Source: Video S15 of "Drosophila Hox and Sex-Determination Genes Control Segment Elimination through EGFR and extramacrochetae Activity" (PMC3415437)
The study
Adult Drosophila males lack the seventh abdominal segment (A7), which females have. The authors film living pupae to study how cells of this segment behave, and test Hox, sex-determination and EGFR pathway genes.

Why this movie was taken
It tests raised EGFR signalling in A7. A male pupa (UAS-Spi.m-GFP; MD761-Gal4 UAS-GFP/+) expresses Spi.m, the unprocessed form of the EGFR ligand Spitz, under MD761-Gal4, which is active in parasegment 12 (A6p-A7a) and some posterior cells. Green is GFP in the driver's domain. Red is not explained for this movie; it is probably the nuclear marker His2A-RFP used in similar movies, which also strongly labels moving macrophages or hemocytes. Larval epidermal cells are big; histoblasts, the adult precursors, are small. Single panel, confocal maximum projections, posterior at the top. About 35-48 h after puparium formation, frames stated as 10 min apart (73 frames would span 12 h). No clock or scale bar is visible in the frames supplied.

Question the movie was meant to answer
What happens over time to the larval cells and the histoblasts of the male A7 when Spi.m is expressed there?

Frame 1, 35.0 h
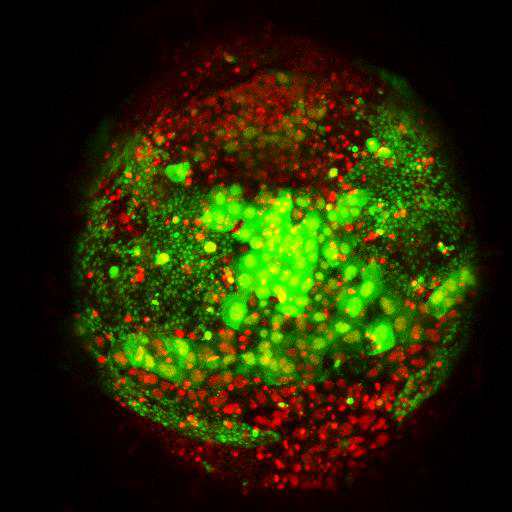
The dorsal abdominal epidermis is replacing its larval cells with adult ones. In the abdomen generally, small diploid histoblasts divide and spread from nests on each side, while large polyploid larval cells leave the epithelium basally and are engulfed by hemocytes. In the normal male A7, the adult tissue is itself then removed, under control of Abdominal-B and the male form of Doublesex. Here the driver domain makes extra Spitz precursor. Because this form must be trafficked by Star and cleaved by a Rhomboid protease before secretion (PMC2950126), the gain in EGFR signalling depends on how much processing machinery the cells have. The test is whether extra ligand changes larval cell loss, histoblast survival, or both.

Replacement is well advanced but incomplete. A compact island of large GFP-positive larval cells still holds the dorsal midline, its cells closely packed, with looser larval cells toward the anterior. Dense fields of small, more weakly GFP-positive histoblasts flank it, and a second, more anterior pair forms thin crescents; in neither pair have left and right met. Posterior to the island lies a deeper field of nuclei, the larger ones faintly GFP-positive, perhaps larval cells of A8. Farther anterior, many large nuclei lack GFP and probably belong to larval cells outside the driver domain. Small, bright His2A-RFP-like bodies around the island are probably hemocytes, and the rounded GFP bodies among the histoblasts could be dying larval cells or engulfed remains; one frame cannot show active extrusion.

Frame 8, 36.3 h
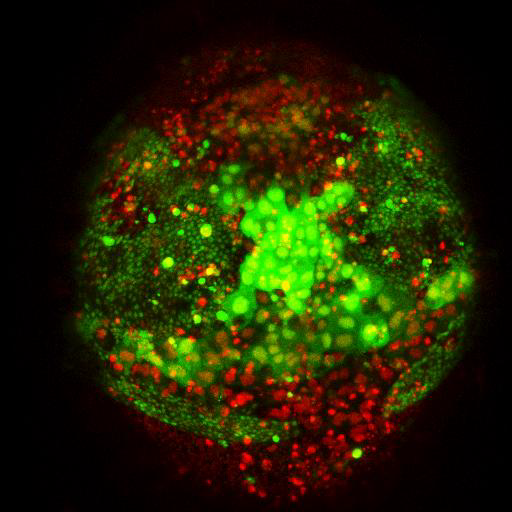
Larval cell loss in A7 continues piecemeal at the edges, while the midline core holds. An isolated GFP-positive larval cell posterior to one histoblast field shrinks and gives way to a few small round GFP bodies within about 40 minutes; strongly labelled cells in the opposite posterior flank also break up into small bodies. This supports the earlier reading that at least some of the rounded GFP bodies are larval remains, probably carried by hemocytes, though basal extrusion itself cannot be resolved in a projection.

The larval cluster at one posterior corner of the island behaves differently: it dims and narrows, but its leading cells keep their large nuclei and move posteriorly, drawing the cluster out. Some of the dimming may only mean that these cells sink deeper. Small histoblasts now occupy part of the ground beside it, so this corner is being reshaped more than it is dying. Most large cells of the core remain packed together, so extra Spitz precursor has not caused rapid, wholesale larval removal. Both histoblast fields stay dense, with no clear wave of loss. Over so short an interval, slower or faster clearance than normal cannot be judged.

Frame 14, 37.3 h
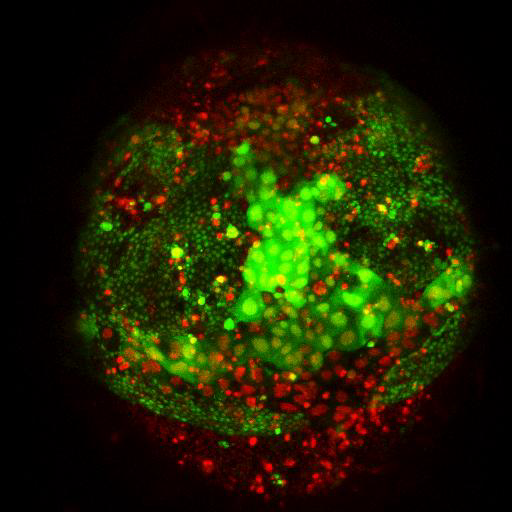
The A7 larval epithelium is narrowing slowly at its margins while one corner is drawn out toward the posterior. The midline island narrows modestly. Its posterior extension lengthens into a short string of GFP-positive cells whose leading nucleus advances by two to three nuclear diameters, with small histoblast nuclei moving up beside it, so the string is being remodelled rather than lost. The field of faintly labelled larger nuclei posterior to it shrinks meanwhile, probably through cell clearance, although movement out of view could contribute. At an anterior corner, a small larval cell next to a large one rounds into a compact bright body and separates from the island, probably an early step of death or extrusion. The core stays a coherent, crowded sheet, so there is no collective collapse.

One large GFP body over a histoblast field moves toward the island without breaking up. It may ride with the advancing sheet or be carried by a hemocyte, so clearance of such bodies is not always as quick as the earlier example suggested.

Histoblast fields remain dense, including the more anterior pair edging toward the midline, with no sign yet of mass histoblast loss. Persistence of the core could reflect survival signalling from Spitz or simply the normal schedule.

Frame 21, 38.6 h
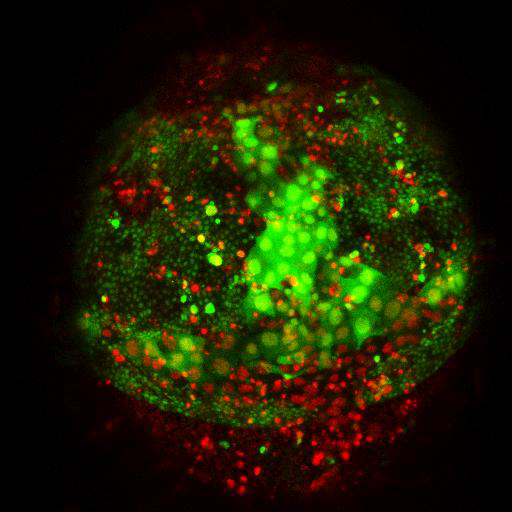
The A7 larval epithelium is deforming along the midline more than it is dying, probably pressed by the advancing histoblasts. One posterior extension lengthens further into a strand of large GFP-positive cells, while the opposite arm draws in and the core between them becomes more pinched. The strand cells remain large and nucleated, so rearrangement or tension explains this better than breakup. The larval cells may also contribute actively: in other abdominal segments they migrate to the midline even when their death is blocked (PMC11472926). The strand advances into ground vacated by the field of faintly labelled larger nuclei posterior to it, which keeps receding among many probable hemocytes.

Larval loss continues at the fringes: a cell on the core's posterior edge dims, and the lateral larval patches shrink modestly. The large cell at the anterior corner still adheres to the island. Most core cells persist, which could fit Spitz-supported survival but does not demonstrate it.

The large GFP bodies over the neighbouring histoblasts shift back and forth while the sheet itself stays orderly. If tracked correctly, this favours hemocytes carrying engulfed remains over riding with the epithelium. Histoblast fields remain dense.

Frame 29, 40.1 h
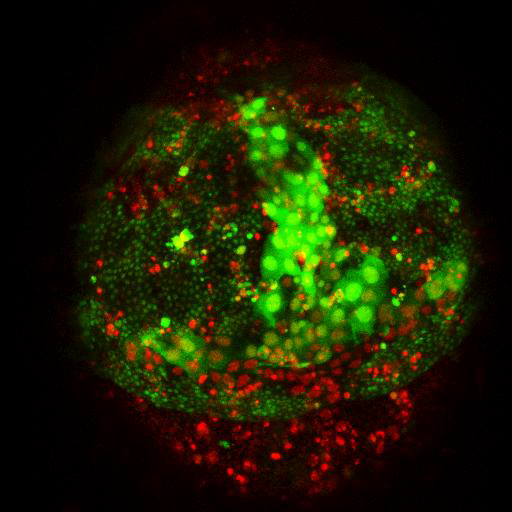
The larval A7 keeps narrowing into a midline column, probably pressed by the histoblasts, and larval cells are still lost mainly from its edges. The core narrows chiefly from one flank, where histoblast nuclei move up beside it. A dim larval cell in the angle between the core and the posterior strand disappears, and small GFP bodies gather along that flank, probably fragments of dying cells. The strand comes more into line with the core but stays joined by only a thin bridge. Its large cells persist, supporting rearrangement over breakup.

Within the anterior core, a His2A-RFP-like body occupies a persistent gap among larval cells. It may be a hemocyte at a site of cell loss, but engulfment is not resolved.

Two large GFP bodies move away from the island, converge and cluster over the dense histoblast sheet, strengthening the case for hemocytes carrying larval remains. Most core cells endure, and there is no mass histoblast loss. In a male with the same driver but no Spi.m, only a small remnant of the brightly labelled larval cells is left at about this age, so larval loss here is probably already delayed, allowing for approximate staging.

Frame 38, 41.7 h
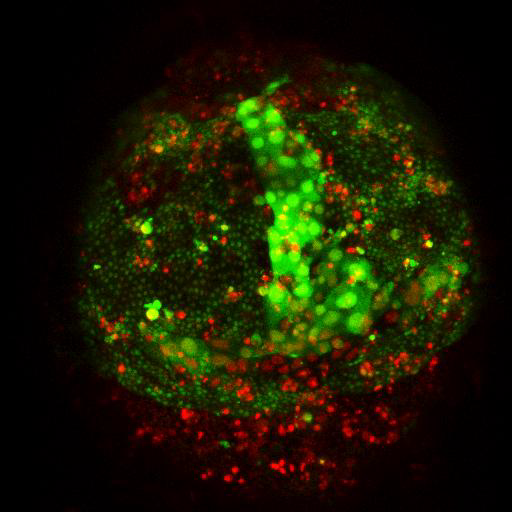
The two larval groups of the male A7 are joining into one straighter midline column, and rearrangement still outpaces death. The gap beside the thin bridge narrows as large, dimmer GFP-positive cells come to span it, so the bridge was not about to break. Meanwhile the core narrows further between the histoblast fields. Just posterior to the column, a separate, faint GFP-positive profile brightens into a slender form, probably a stretched larval cell, and comes to lie against the column's tip.

The gap around the His2A-RFP-like body in the anterior core shrinks to a slit and largely closes as larval neighbours crowd in, yet the body itself stays at the same place among them. The site is therefore not simply sealed and finished; a hemocyte lodged beneath the sheet, or a dying larval cell's nucleus, would both fit.

The fragments beside the core gather into a compact cluster, then disperse and lose much of their GFP, consistent with hemocyte uptake and digestion. The paired GFP bodies separate, one moving anteriorly to join another, which again suits motile hemocytes. The lateral larval patches dim, but most core cells survive. The flanking histoblast fields stay dense, and the more anterior pair nearly closes across the midline, pushing into the ground of the larval cells without GFP.

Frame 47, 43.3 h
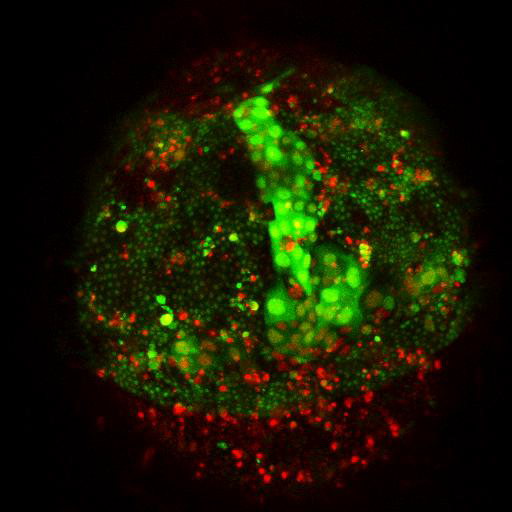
The larval A7 is now coming apart at its anterior end, where loosening had so far been limited to edge losses. The bridge of larval cells linking the midline group to one lateral patch thins and breaks, probably through cell loss and retraction together, and small nuclei appear across the former link. The lateral patch shrinks. The midline core tapers to a wedge, and a cleft separates its tip from a large GFP-positive cell that was continuous with it.

His2A-RFP-like bodies occupy the cleft, and the one lodged in the core stays at its site throughout, as a hemocyte waiting beneath dying larval cells would. Fine GFP fragments appear at this flank and then spread among the histoblasts, suggesting that an edge cell died and its remains were carried off, though extrusion is not resolved.

Elsewhere the column narrows only slightly, and the slender GFP-positive cell posterior to it stays against its tip. The anterior histoblast pair becomes continuous across the midline, while the flanking fields are still parted by the column. They remain dense, with no visible wave of loss. In a same-driver male without Spi.m, the compact larval cluster has gone by about this age and the labelled histoblast area has contracted, so both tissues probably outlast their normal time here.

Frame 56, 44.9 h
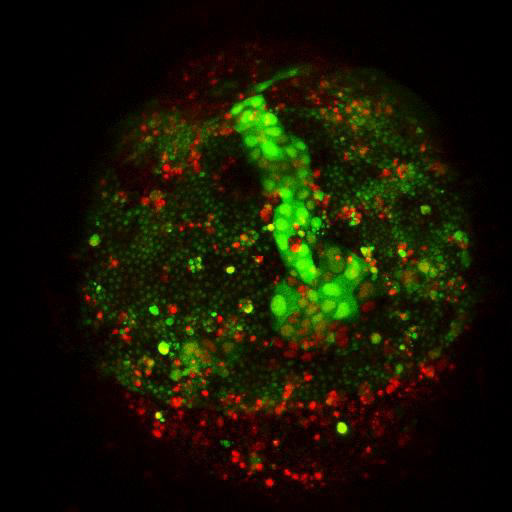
The larval A7 is now being hollowed from within as well as eroded at its edges. A hole opens around the His2A-RFP-like body that has stayed in the anterior core since before the earlier gap closed, and it remains open for over an hour. The same site has thus reopened. A hemocyte engulfing a larval cell there would fit, though the missing cell's exit is not resolved. The anterior core narrows to a strap beside the hole, and late in the interval, rounded GFP bodies and fine fragments gather along the flank facing the lateral histoblasts, probably remains of dying edge cells.

The anterior cleft does not become a clean break: the core's tip swings across and stays in contact with the anterior larval group, while the bodies in the cleft become smaller and scatter. The far lateral patch becomes dimmer and more granular.

The slender cell posterior to the column lengthens, consistent with stretching by surrounding tissue, and a fainter GFP-positive patch appears beside it. Posterior larval cells mostly survive, and both histoblast fields remain dense, so extra Spitz precursor has not stopped larval loss or visibly triggered mass histoblast removal.

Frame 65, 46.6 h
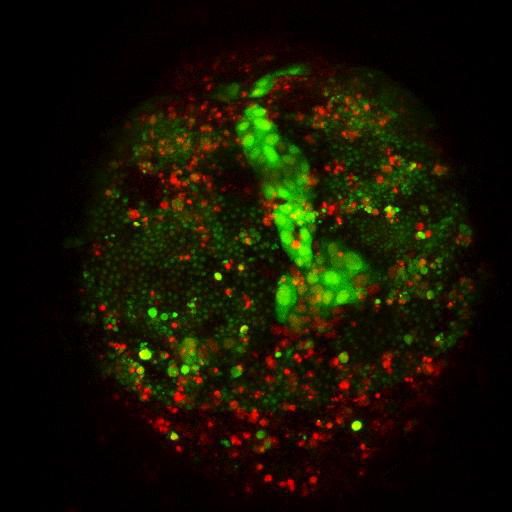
The larval A7 column is now losing contact with the cells at its posterior tip as well as narrowing. The slender GFP-positive cell that lay against the tip thickens and brightens, the fainter patch beside it becomes clearer, and by the end of the interval a gap separates both from the blunt, slightly retracted end of the column. The contact between them was probably broken as neighbouring cells rearranged or died.

At the anterior end, the large outlying larval cell shrinks from a broad to a slender profile, losing roughly a quarter to a third of its width, consistent with apical constriction before extrusion or with squeezing by histoblasts. The column's tip still touches the anterior group. The internal hole, now open for nearly three hours, narrows around its probable hemocyte, while a small second gap appears farther posterior. Rounded GFP bodies crowd onto one flank of the column beside the hole, probably remains of edge cells dying there.

Probable hemocytes become more numerous among the histoblasts anterior to the group. Most column cells remain large and GFP-positive, and the histoblast fields stay dense, showing no mass removal.

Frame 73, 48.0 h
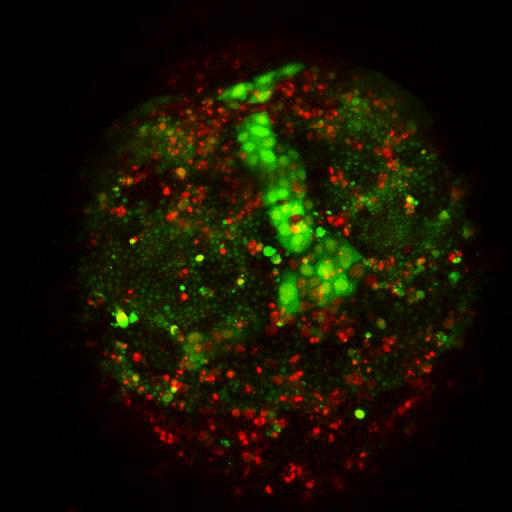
The larval A7 column is now detaching from the anterior larval group, through the death of cells at its tip. An edge cell there rounds up, then within about an hour gives way to a few compact GFP bodies that sit in a widening cleft. His2A-RFP-like bodies appear beside them, as arriving hemocytes would, though engulfment is not resolved. The remaining tip draws back from a taper to a blunt end, perhaps released from tension. The hole around the probable hemocyte changes shape and shrinks but persists.

The large outlying anterior cell keeps its width and nucleus and shortens only slightly, so the shrinkage that suggested approaching extrusion has slowed. Posterior to the column, the slender cell and its fainter neighbours now form a transverse strip of several large GFP-positive cells; probably some larval cells have moved into view.

Two large GFP bodies over the histoblasts move laterally and converge, again like cargo in hemocytes. The dense histoblast fields still show no mass loss and remain parted by the column. In a same-driver male without Spi.m, the compact larval cluster had gone several hours before this age.

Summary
Adult histoblasts replace the larval epidermis by advancing from both sides while larval cells leave singly and their remains are cleared, probably by hemocytes. At 35.0 h, dense histoblast fields flank a broad midline island of large GFP-positive larval cells. From 35 to 38 h, larval cells disappear mainly from the island's edges and lateral patches, and a field of faintly labelled larger nuclei posterior to it, perhaps A8, recedes. One corner of the island is drawn out posteriorly into the space. The survivors rearrange, probably under histoblast compression, and by 41.7 h the two larval groups form one midline column. Anterior to it, most large larval nuclei without GFP disappear between 37.3 and 44.9 h, and the anterior histoblast pair joins across that ground by about 43 h.

After 43 h the column loses cohesion. The link to a lateral patch breaks, a hole opens around a probable hemocyte by 44.9 h, and by 46.6 h the column has lost contact with a slender cell at its posterior tip. By 48.0 h, dying cells leave a cleft between the column's anterior end and the anterior larval group, while several larval cells lie posteriorly as a separate strip. GFP-bearing bodies move among the histoblasts throughout. The histoblast fields remain dense, although their GFP dims.

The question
With Spi.m expressed, larval cells are lost slowly and incompletely, and histoblasts stay. The same study's male with this driver but no Spi.m (Video S8) is the comparison: there the brightly labelled area falls to about a quarter within five hours, the compact larval cluster is gone by the end (about 42-43 h), and the labelled histoblast area contracts against the genitalia. Here about half of the bright area remains after five hours, and three separated larval groups survive at 48.0 h. Histoblast nuclei in a fixed part of the flanking field thin by only about a tenth over 13 h, with no visible mass extrusion. The movie therefore supports delayed larval removal and retained histoblasts, without a complete block of larval loss. This fits other abdominal work, where active EGFR reduces larval cell elimination and EGFR knockdown hastens it (PMC11472926).

The limits are one pupa per genotype, approximate staging, different starting areas and views, no report of EGFR activity, and inferred segment borders. Weak GFP also extends into the anterior histoblast pair, so GFP alone does not mark A7. Filming ends with larval cells still present, so later histoblast removal remains possible.

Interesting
1. *The order of larval clearance is reversed.* Here GFP-negative anterior larval cells mostly clear by 44.9 h while GFP-positive ones persist; in the control the GFP-positive A7 cells go first, with many anterior larval nuclei still present. Spitz protecting its producers and neighbours would explain this better than late clearance of A7. In a male with extra EGFR instead (Video S14), larval cells clear but an A7 remains, so ligand and receptor may differ in effect. Confidence is moderate. Test with staged siblings, an ERK activity reporter and EGFR-deficient larval clones.

2. *Separate larval groups merge into a column, then split.* Histoblast pressure, larval migration or larval contractility could drive this, with cell death later breaking the links. I am confident of the reshaping, less so of the forces. Test with membrane and myosin markers, laser cuts and blocked histoblast division.

3. *One gap closes and reopens.* A gap around a His2A-RFP-like body closes by about 41.7 h, but the body stays at that site and a hole opens around it again before 44.9 h, then lasts for hours. A lodged hemocyte might hinder sealing, or repeated deaths may occur there. Confidence is low because projections hide depth and the body's identity is inferred. Test with hemocyte and junction markers in optical sections, and hemocyte depletion.

